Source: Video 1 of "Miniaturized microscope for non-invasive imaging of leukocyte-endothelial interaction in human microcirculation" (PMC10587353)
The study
The authors build a miniature oblique back-illumination microscope, hold its tip against the inner lower lip of a human volunteer, and film blood cells in the small vessels of healthy and locally inflamed oral mucosa.

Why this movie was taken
It is the test of the instrument on fast blood flow in healthy tissue of a healthy volunteer. There is no dye or label. Green light (530 nm) enters the tissue beside the lens and scatters back at an angle, giving grey-scale phase-gradient contrast that outlines cell edges. Haemoglobin absorbs this light, so red blood cells look dark; leukocytes do not absorb it strongly. Single panel. Acquired at 200 frames per second with about 0.5 ms exposure; the methods describe registration, cropping and subtraction of a blurred image for such movies. The file repeats frames (3569), and no clock is printed. Scale bar 20 µm.

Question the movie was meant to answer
Can individual blood cells, and leukocytes in particular, be seen and told apart in flowing blood, and how do they move through the vessels?

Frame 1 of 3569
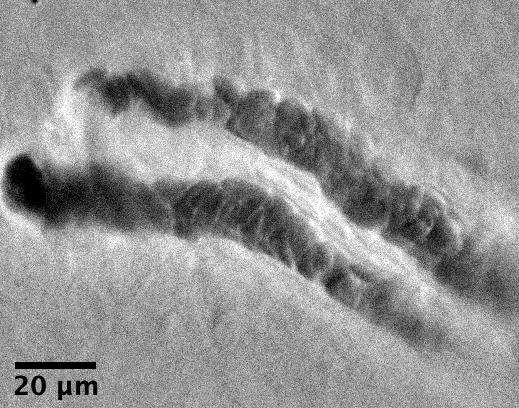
Two microvessels in the lip's inner lining carry blood through the connective tissue just under the epithelium. Their red-cell columns are only about 10-14 µm across, slightly wider than one red cell, so they are capillaries or the smallest venules. They run side by side and may be two limbs of one capillary loop, though no junction is visible. Such vessels deliver oxygen through a single endothelial layer, which is too thin to distinguish here. Red cells, about 8 µm wide, must line up and bend to pass. Leukocytes are rarer, rounder and stiffer; in other microvessels they can slow the red cells behind them, and they adhere more when endothelium is inflamed.

At this instant both vessels are perfused and densely filled with haemoglobin-rich cells. In the lower vessel, thin pale lines cross the column every few micrometres, probably cell borders or plasma between red cells stacked face to face; the upper column is lumpier, with cells packed less regularly. The lower vessel's very dark, rounded end probably marks where it turns into depth, giving light a longer path through haemoglobin. I cannot identify a leukocyte yet. One frame gives neither flow direction nor speed; the following frames will test whether pale, weakly absorbing cells pass among the red cells.

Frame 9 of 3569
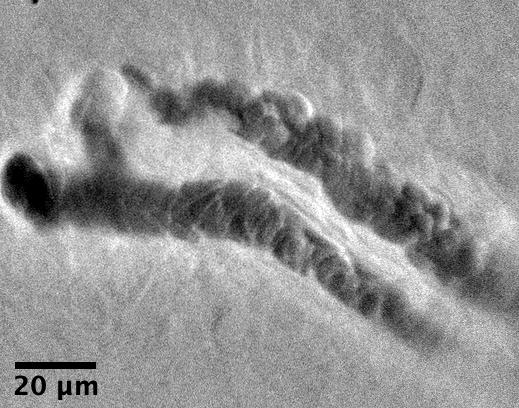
The two vessels are continuous: red cells have entered a short segment linking them, which looked almost empty before because it probably held mostly plasma, with no haemoglobin to darken it. This supports a capillary loop, although the view does not show whether the link joins the lower vessel at its foot or crosses over it from deeper down.

Blood climbs out of the lower vessel's side through this link and then runs along the upper one. A new red-cell train fills the link from below, while the tail of the train ahead has moved about 11 µm down the upper vessel. At 200 acquired images per second this corresponds to about 0.4 mm/s, an ordinary capillary speed, if I have matched the same cells.

Between the two trains lies a pale gap at the bend. It could be plasma alone or contain a leukocyte, whose stiffness can hold up the red cells behind it; a rounded outline is faint. Cells have also rearranged in the lower vessel, but its flow direction remains unclear.

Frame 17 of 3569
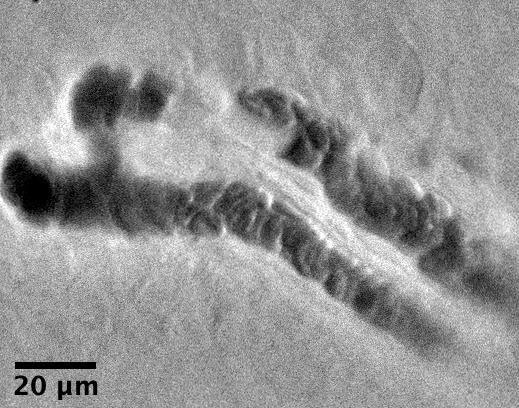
The gap in the upper vessel travels with the blood, and it probably carries a leukocyte. Red cells have come out of the link and rounded the bend. The gap ahead of them stays about 17 µm long while the red-cell tail beyond it moves off, so a parcel of flowing blood is moving through, and this is not an empty stretch of vessel. A pale, curved border about 10 µm across moves inside the gap. A leukocyte, full-sized but with little absorption, would look like this, though plasma bounded by bright red-cell edges could mimic it. The dense red-cell front behind fits a stiffer cell leading a train. The gap does not pause, so there is no sign of adhesion.

The parcel advances about 13 µm every 30 ms, or 0.4-0.5 mm/s. In the lower vessel, cell borders shift toward the link by a similar amount, which suggests that this limb feeds the loop, but similar neighbouring cells make that match tentative.

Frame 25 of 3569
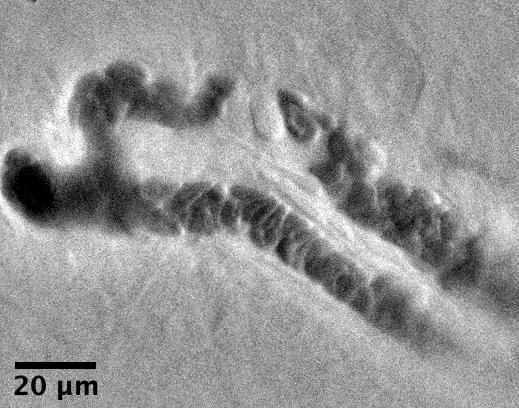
The pale parcel now looks more like a leukocyte. A thin, curved border encloses a weakly absorbing body about 7 by 12 µm, directly behind the last red cell of the train ahead. That red cell shows a dark rim around a paler centre, as expected for a biconcave disc seen tilted, and it has probably turned as it passes. A clear strip, presumably plasma, separates the pale body from the red cells behind, so my earlier suggestion that it directly leads a packed train is weakened.

The following red cells have advanced about 16 µm, strung into a thin, wavy file, while the tail ahead moved about 10 µm, narrowing the gap to roughly 11 µm. They may be catching up with a slower leukocyte, or blood may slow as the vessel widens.

In the lower vessel, two pale notches moved 10-11 µm toward the link, strengthening the case that this limb feeds it. Over about 30 ms, these steps mean roughly 0.3-0.5 mm/s.

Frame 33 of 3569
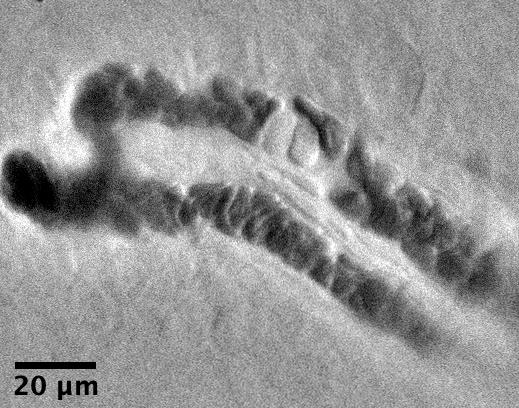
The pale, probable leukocyte keeps moving with the blood and shows no sign of holding back the cells behind it. Its rear border advanced about 10-11 µm along the upper vessel and the red-cell front 11-12 µm, leaving a pale strip of roughly 7 µm between them. This weakens my earlier idea that the red cells were catching up with a slower leukocyte.

The crowding is instead ahead of it: the last red cell of the leading train moved less, perhaps 4-8 µm, and changed from a ringed disc to a dark, curved profile lying along the body's outer side. It has probably turned edge-on and bent in the shear between its neighbour and the wall, as a soft, nucleus-free cell can. The pale strip behind has straight sides and could be plasma or a second weakly absorbing cell.

In the lower vessel, notches moved another 10-11 µm toward the link, so this limb very likely feeds it, at about 0.35 mm/s.

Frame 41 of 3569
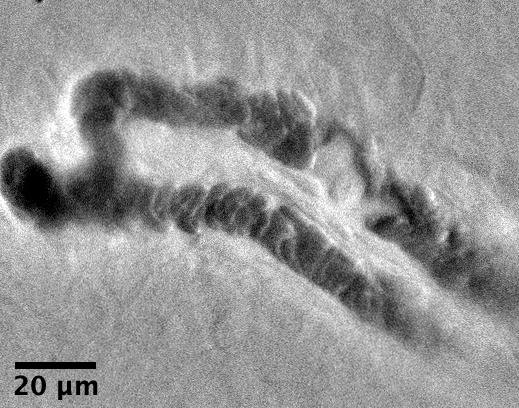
Blood slows in both limbs, and the probable leukocyte slows with its neighbours without sticking. In the upper vessel the pale body's rear border, the red-cell front behind it and the bent red cell beside it now advance only 6-7 µm every 30 ms (about 0.2 mm/s, half the earlier speed), and the tail of the train ahead moves at the same pace. The lower limb slows too, from about 0.4 to 0.3 mm/s. A slowing shared by both limbs points to a fall in driving pressure, probably the declining part of a heartbeat, more than to the cell itself obstructing flow; the leukocyte's own resistance could still contribute. The upper column is wider here, which would make the same flow pass more slowly at all times; if this is one loop, it is probably the venous limb.

A slender red cell from the front behind now almost meets the bent one, arching over the pale contents along the outer wall. The pale strip and body keep their spacing and look like one region about 12 µm across. They could be one leukocyte with an internal border, two cells, or a cell with trapped plasma.

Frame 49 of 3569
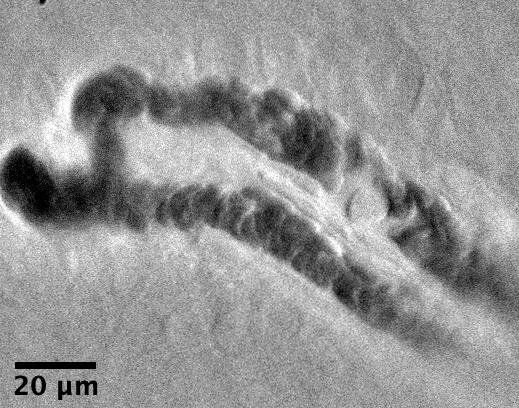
The probable leukocyte now stands out as a single rounded cell, travelling with the blood along the inner side of the upper vessel. A thin, curved border marks its upstream side and encloses an even, weakly absorbing body about 8-10 µm across. The 12 µm region I described earlier was therefore probably this one cell plus adjacent plasma. It could still be a plasma pocket outlined by red cells, but the closed, rounded border makes that less likely.

The arch of red cells around it has opened. The slender cell behind is now a short, separate profile near the outer wall, and the bent one is pressed against the body's downstream side. Red cells probably turn and slide here because the stiffer leukocyte leaves them only a narrow channel.

The following front advanced about 7 µm and the leading tail about 6 µm in roughly 30 ms, or 0.2-0.25 mm/s, so nothing has arrested even at this slow phase. The lower vessel still moves toward the link at about 0.3 mm/s.

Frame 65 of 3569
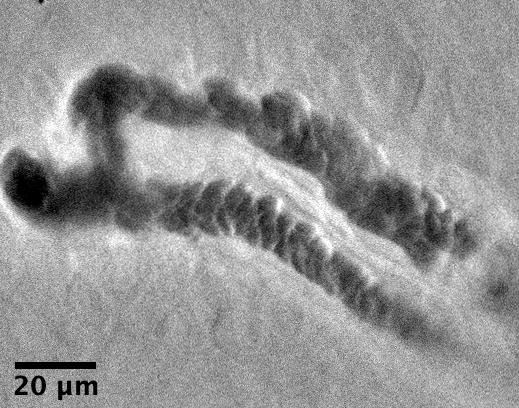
The probable leukocyte leaves the upper vessel's focused stretch without sticking, and red cells take its place. It first appears at its clearest, as a round, weakly absorbing body about 9-10 µm across against the inner wall, with red cells bent over its outer and downstream sides. This strengthens the leukocyte reading, since a plasma pocket would be unlikely to stay this round while its neighbours deform. Its border then fades into a pale gap near the vessel's blurred end, probably because the vessel tilts out of focus there, so I cannot follow the cell itself further.

Blood speeds up again in both limbs: the red-cell front behind the leukocyte advances about 30 µm in steps of roughly 10 µm per 30 ms (0.35-0.4 mm/s, up from 0.2), and the lower limb rises from about 0.35 to 0.6-0.7 mm/s. A slowing and recovery shared by both limbs within about a third of a second fits the heartbeat; a release after the cell left is less likely, because the speed recovers while it is still in view. Behind the front, red cells pack the limb densely, so supply continues.

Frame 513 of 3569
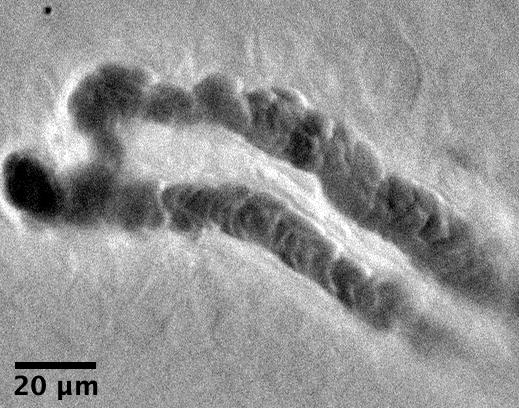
A second probable leukocyte passes round the loop during this 2.2 s and shows how blood gets from one limb to the other. In the feeding limb, a thin curved border encloses a weakly absorbing body about 10 µm long and 7 µm wide, riding at the rear of a plasma gap just ahead of the next red-cell train and travelling at about 0.4 mm/s. Red cells ahead of it are bent into chevrons with tips downstream, the parachute shape that red cells take where flow is fastest along the axis.

The pale parcel does not turn straight up the link. It passes the link's foot, the lower vessel's very dark end then briefly loses haemoglobin, and only about 60 ms later does the link clear, followed by the bend and the upper limb. The dark end is therefore probably the loop's apex, turning through depth, and the link its return, crossing the feeding limb. A side branch there is not excluded.

Blood in both limbs speeds up and slows together, about every 0.8 s (roughly 0.4 to 1 mm/s in the feeding limb), as a heartbeat would drive it. Both limbs end densely packed, so nothing lodged.

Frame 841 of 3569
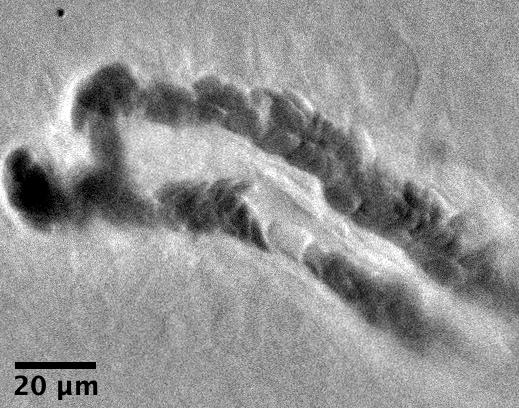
The loop keeps a dense red-cell supply, and a new leukocyte candidate then reaches the feeding limb. For most of this roughly 1.6 s, red cells stack almost face to face across the lower limb and crowd less regularly in the wider upper one. The link stays filled, so blood keeps reaching the upper limb, and its speed continues to rise and fall with the heartbeat.

At the end a pale gap of roughly 15-18 µm splits the feeding limb's red cells, having entered at its out-of-focus upstream end some 50 ms before, so it moves at about flow speed. It holds a curved border around a weakly absorbing body 8-10 µm across, near the outer wall and just ahead of the following red cells. This is probably a leukocyte with plasma beside it, though red-cell edges around plasma could look similar. The last red cells ahead are tilted, with a thin edge trailing along the outer wall, probably sheared in the slower flow there.

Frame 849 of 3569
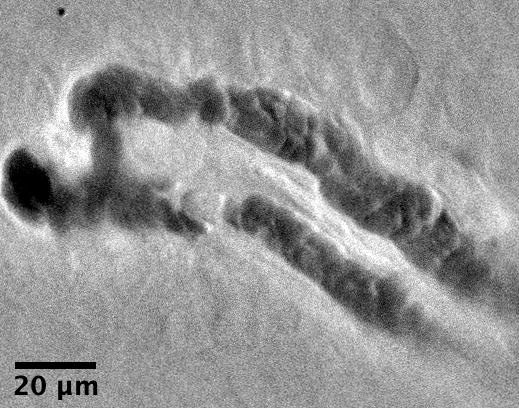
The leukocyte candidate in the feeding limb is flowing freely and does not stick. The weakly absorbing body, still rounded at 9-10 µm across, advanced about 22 µm toward the link, and the front of the red-cell train behind it moved a similar distance. Keeping its size and curved border over that distance makes a leukocyte more likely than plasma, although unlabelled contrast cannot settle its identity.

The tail of the tilted red cells ahead moved only about 16 µm, so the pale body has drawn alongside it and the red cells now lie between it and the outer wall. Flow is slower near the wall, so the more central body probably overtakes these soft cells as they are sheared and squeezed aside.

The body covers this distance in roughly 30 ms, about 0.7 mm/s, faster than the 0.4 mm/s of the previous candidate in this limb. The difference lies within the swing of flow over a heartbeat, so it probably reflects the phase of the beat, not a property of the cell.

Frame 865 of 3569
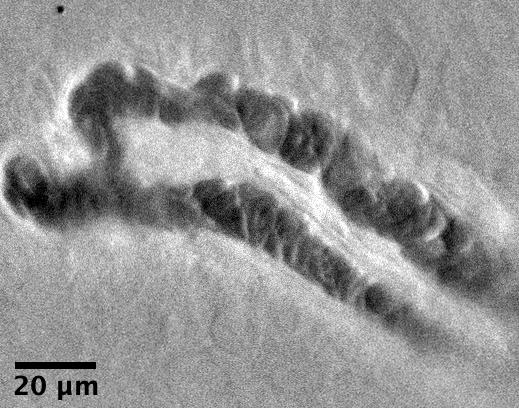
The leukocyte candidate passes the foot of the link without lodging, and red cells close in behind it. Its pale gap first moves about 17-18 µm along the feeding limb, shortening to roughly 8-10 µm, and is lost where the limb runs under or over the link and focus is poor; stacked red cells fill its place.

It has probably gone on into the lower vessel's deep end. That end, normally very dark, develops a paler centre about 60 ms after the gap reaches the link's foot, about the time blood at this speed needs to cover the distance. The previous candidate paled the deep end in the same way before the link cleared, so blood seems to go round this deep turn first. The link still holds red cells, with a thin pale streak.

Following red cells advance about 17 µm, then 14 µm, per 30 ms (0.6 then 0.5 mm/s), so flow is slackening. In the upper limb, red cells now gather in clusters, including a smooth 12-14 µm one that absorbs too strongly to be a clear leukocyte.

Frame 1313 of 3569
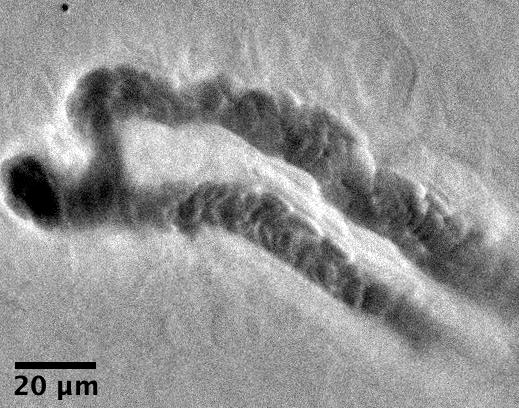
The third leukocyte candidate completes the loop early in this 2.2 s, and dense red-cell flow then fills both limbs. Within about 0.1 s the link clears of red cells, a pale rounded parcel appears at the bend, and it travels the whole upper limb in about 0.15 s. Near the far end it shows again as a rounded, bordered, weakly absorbing body about 8 µm across among deformed red cells, so the cell seen in the feeding limb very probably came through intact and without sticking.

The deep end has refilled with haemoglobin by then. The order, deep end first and link afterwards, makes it the loop's turn through depth and not a separate outlet, though a hidden side branch cannot be excluded.

No further candidate follows before the interval ends. Such scarcity is expected: at about 0.7 mm/s, a normal leukocyte count would bring one every one to three seconds through a vessel this size. Flow still pulses with the heartbeat, about 0.4 to 1.1 mm/s in the feeding limb.

In the upper limb, cells change while indentations recur at similar places, just past the bend and midway along the outer side. These may be wall contours, perhaps endothelial or pericyte bulges.

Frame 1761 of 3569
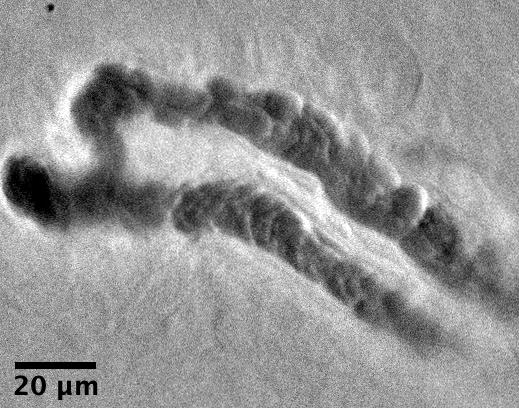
Three more pale parcels travel round the loop in this 2.2 s, all late in it, and none stops. The first carries a curved border around a weakly absorbing body in the feeding limb, riding just ahead of the following red cells, so it is a good leukocyte candidate. In the upper limb it spreads into a pale region along the inner wall, with red cells displaced outward and no closed border. The second and third cross the feeding limb as pale gaps without a full outline; plasma alone remains possible for them. Each time the deep end or the link pales in between, and the parcel then reaches the upper limb about 0.1-0.15 s after leaving the feeding limb.

These passages are fast. The second gap moves about 40 µm in 30 ms, or 1.3 mm/s, near the peak of a heartbeat, while troughs stay near 0.6 mm/s. Red cells refill every site at once, so nothing has lodged.

At the end, a smooth, rounded profile 8-10 µm across bulges toward the outer wall. It absorbs about as strongly as its neighbours, so it is probably a red cell turned face-on, or several overlapping, not a leukocyte. The narrowing just past the bend recurs, which fits a wall contour; the midway outer notch does not stay in place, so passing red cells probably made it.

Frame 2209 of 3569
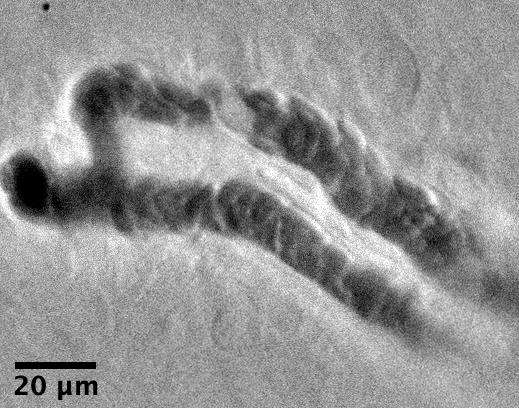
Four pale parcels enter the loop in this 2.2 s, and the last is in the upper limb as the interval ends. The first two are good leukocyte candidates: each shows a curved border around a weakly absorbing body in the feeding limb, at the rear of its gap and just ahead of the following red cells. The second reappears in the upper limb as an even, rounded body about 9-10 µm across and keeps its outline along the limb before red cells replace it. The third is a smaller pale pocket along the outer wall and could be plasma.

The fourth crosses the feeding limb close behind it, thins the dark deep end, clears the link, and ends just past the narrowing beyond the bend as a weakly absorbing region about 8-9 µm long that spans almost the whole lumen and parts two red-cell trains. Having come round in about 0.12 s, it is moving with the blood and is not held up there. Its size and the slightly hollow rear of the train ahead fit a leukocyte filling the vessel.

In the feeding limb, stacked cells keep changing their grouping and speed still swings with each heartbeat, from about 0.5 to above 1.1 mm/s.

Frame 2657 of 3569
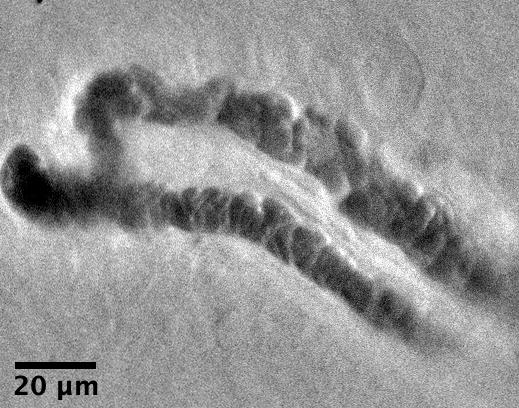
Blood carries the previous candidate out of the upper limb within about 0.1 s, still as a pale body spanning much of the lumen, and two further pale groups follow in this 2.2 s.

About halfway through, two gaps with a small clump of red cells between them run one behind the other through the feeding limb. The deep end breaks up and pales, the link clears, and both gaps then travel the upper limb, where the mottled, roughly 10 µm pale region far downstream belongs to this pair. They may be two leukocytes close together, or one with a plasma pocket.

Near the end another parcel crosses the feeding limb with red cells scattered around a weakly absorbing body, takes the same route, and enters the upper limb as a rounded body about 10 µm across with a closed border and a grainy interior. It absorbs slightly more than earlier candidates, but its outline and its path from the feeding limb favour a leukocyte, perhaps a granular one or one with red cells above or below it.

Elsewhere in the feeding limb, borders separate many individual red cells, probably because plasma opens between them. The narrowing past the bend persists while cells change, further supporting a wall contour.

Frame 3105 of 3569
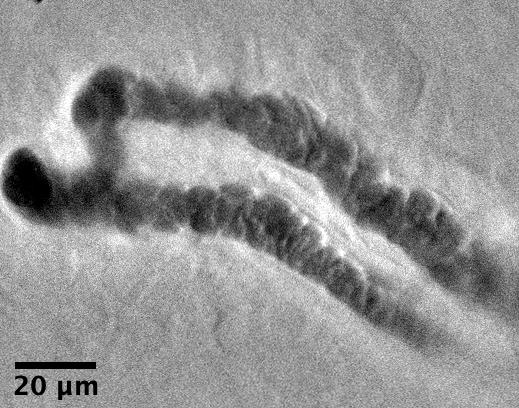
The rounded, grainy candidate travels down the upper limb and out of focus in the first 0.15 s of this 2.2 s, and no other follows. It keeps a closed oval border, about 9 by 12 µm where the column is widest, while red cells bend round its downstream and outer sides. Holding one outline while its neighbours deform makes a leukocyte more likely than a layer of face-on red cells. Red cells replace it at once, so it did not adhere. Similar smooth, moderately absorbing regions without a closed border appear later near the same stretch; those are probably red cells lying face-on or in a thin layer as the column widens.

In the feeding limb, red cells keep changing how they pack. Partway through, one turns enough to show a dark rim and paler centre, the mark of a biconcave disc; by the end, closely spaced borders about 3 µm apart suggest cells stacked nearly face to face. Uneven spacing and rotation in flow could produce these changes; brief reversible aggregation is possible but not shown.

Flow is slower here, with heartbeat peaks of about 0.7-0.8 mm/s and troughs near 0.25-0.4 mm/s in the feeding limb. The link and deep end remain rich in haemoglobin, so no obstruction explains it; lower driving pressure or slight tissue pressure from the probe could.

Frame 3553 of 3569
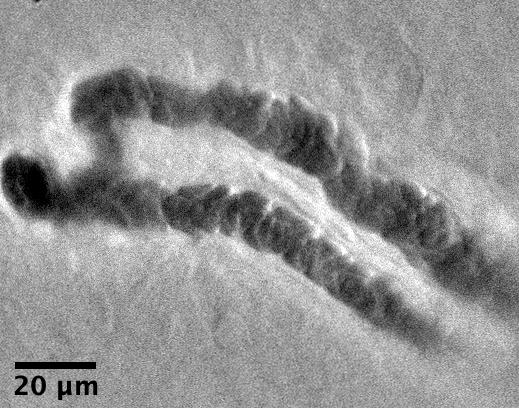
Three leukocyte candidates pass round the loop in this 2.2 s. The first is clearly outlined: a thin curved border encloses an even, weakly absorbing body about 8-10 µm across, nearly filling the feeding limb directly ahead of the next red cells. Plasma alone is unlikely to show that border. It goes through the deep end, then the link, and moves along the upper limb at about 0.4-0.5 mm/s, parting the red-cell column about 0.36 s after it was seen in the feeding limb, so the two sightings are very probably the same cell.

The second crosses the feeding limb at about 1.2 mm/s, at a heartbeat peak, as a pale gap with no full outline, and plasma is possible. The third is a pale pocket along the feeding limb's outer wall; in the upper limb it appears as a short gap just past the bend and, 0.1 s later, as a small rounded body with a bright rim far downstream, which favours a cell. Red cells replace each one promptly.

A thin pale crescent recurs on the upper limb's outer side, perhaps plasma in a wall bulge. A slow, wall-bound leukocyte is not excluded, though red cells occupied that spot early on. Both limbs end densely perfused, with no convincing adhesion, as expected in healthy mucosa.

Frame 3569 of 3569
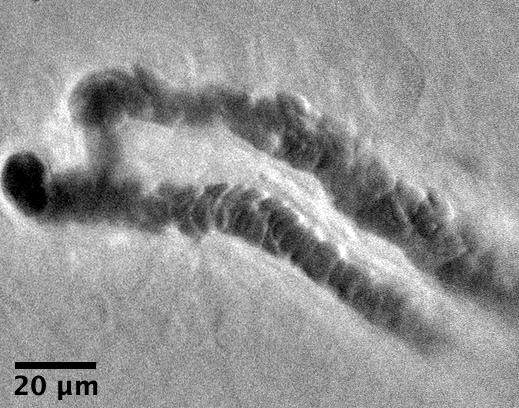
Red cells keep flowing round the loop as the movie closes, with no leukocyte among them. In the upper limb, a curved pale border trailing round a red-cell cluster moves about 8-10 µm downstream every 30 ms, close to 0.3 mm/s, and the feeding limb runs at about 0.5 mm/s. The wider limb is thus the slower one, as it should be when the same blood passes through both.

The pale crescent on the upper limb's outer side does not stay put; red cells take over its place, so it was probably plasma, and the wall-bound leukocyte I left open is now unlikely.

In the feeding limb, thin plasma borders part red cells about 3-4 µm apart, and some bow toward the link, as axial flow would bend them. The deep turn darkens evenly as haemoglobin-rich cells refill it.

Overall, single red cells are often distinguishable here, and the leukocyte candidates, followed from one limb to the other, travelled with the blood, none seen to adhere. Their identity remains probable without a label.

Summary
Red cells, bending and stacking to fit, flow along the lower limb, round a deep turn at its dark end, back through a short link and into the wider upper limb of a probable capillary loop. Plasma and weakly absorbing cells part the red-cell trains. At 200 images per second the movie lasts about 17.8 s.

Blood in both limbs speeds up and slows together about 75 times a minute, a heartbeat: typically between 0.4 and 1.1 mm/s in the lower limb, and 0.3 and 0.7 mm/s in the upper. A first rounded leukocyte candidate travels down the upper limb until about 0.3 s. About fifteen more pale parcels then enter the lower limb, at about 1.4, 4.2, 7.4, 7.7, 8.5, 9.0, 10.2, 10.7, 10.9, 11.8 (a pair), 13.0, 15.9, 16.5 and 17.2 s. Each can be followed into the upper limb, usually reaching it within 0.1-0.2 s of leaving the lower one. None stops, red cells replace each one promptly, and both limbs stay perfused throughout.

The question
The movie largely answers this. Individual red cells can often be told apart by their borders, stacking and biconcave profiles (frames 25 and 3569). Leukocyte candidates stand out as pale bodies mostly 8-10 µm across, most convincingly with closed or curved borders in frames 25-55, 277-289, 841-849, 2041-2095, 2653-2677 and 3181. In nailfold capillaries such moving gaps fall in number when neutrophils are depleted, so they are accepted as leukocyte signs, though plasma pockets can mimic them (PMC5871877). Without a label, identity and subtype remain unproven, and several gaps here without a border could be plasma alone.

Movement is clear. Candidates travel with the red cells at 0.2-1.3 mm/s, following the heartbeat, and none visibly rolls or adheres. Very brief interactions, shorter than about 30 ms, could be missed.

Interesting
First, in the narrow lower limb, several outlined bodies ride at the rear of a plasma gap, just ahead of the next red-cell train (frames 277, 1477, 2041). Leukocytes filling a capillary are known to lag red cells, depleting the blood downstream (PMC5871877), and one passing can lower local capillary speed in the human retina (PMC6592569). In the wider upper limb, the first body instead has red cells crowded ahead and plasma behind, as if it had room to overtake cells slowed near the wall. My confidence is moderate for the first pattern and low for the second. Tracking labelled leukocytes in animal vessels of different widths would test it.

Second, the upper limb repeatedly narrows just past the bend while the cells change (frames 1 and 2209). An endothelial or pericyte bulge could locally raise resistance. I am moderately confident that it is a wall feature, but not of its cause; wall and pericyte labelling in an animal, or longer diameter recordings, could distinguish these.

Third, the lower limb's dark end pales in many passages, before the link does (frames 307 then 319, 865 then 883, 2197 then 2203). It is therefore probably the loop's turn through depth, with the link crossing the lower limb on its way back. I am fairly confident of the route, but a hidden side branch there remains possible. Focusing deeper and comparing flow in each limb would test this.

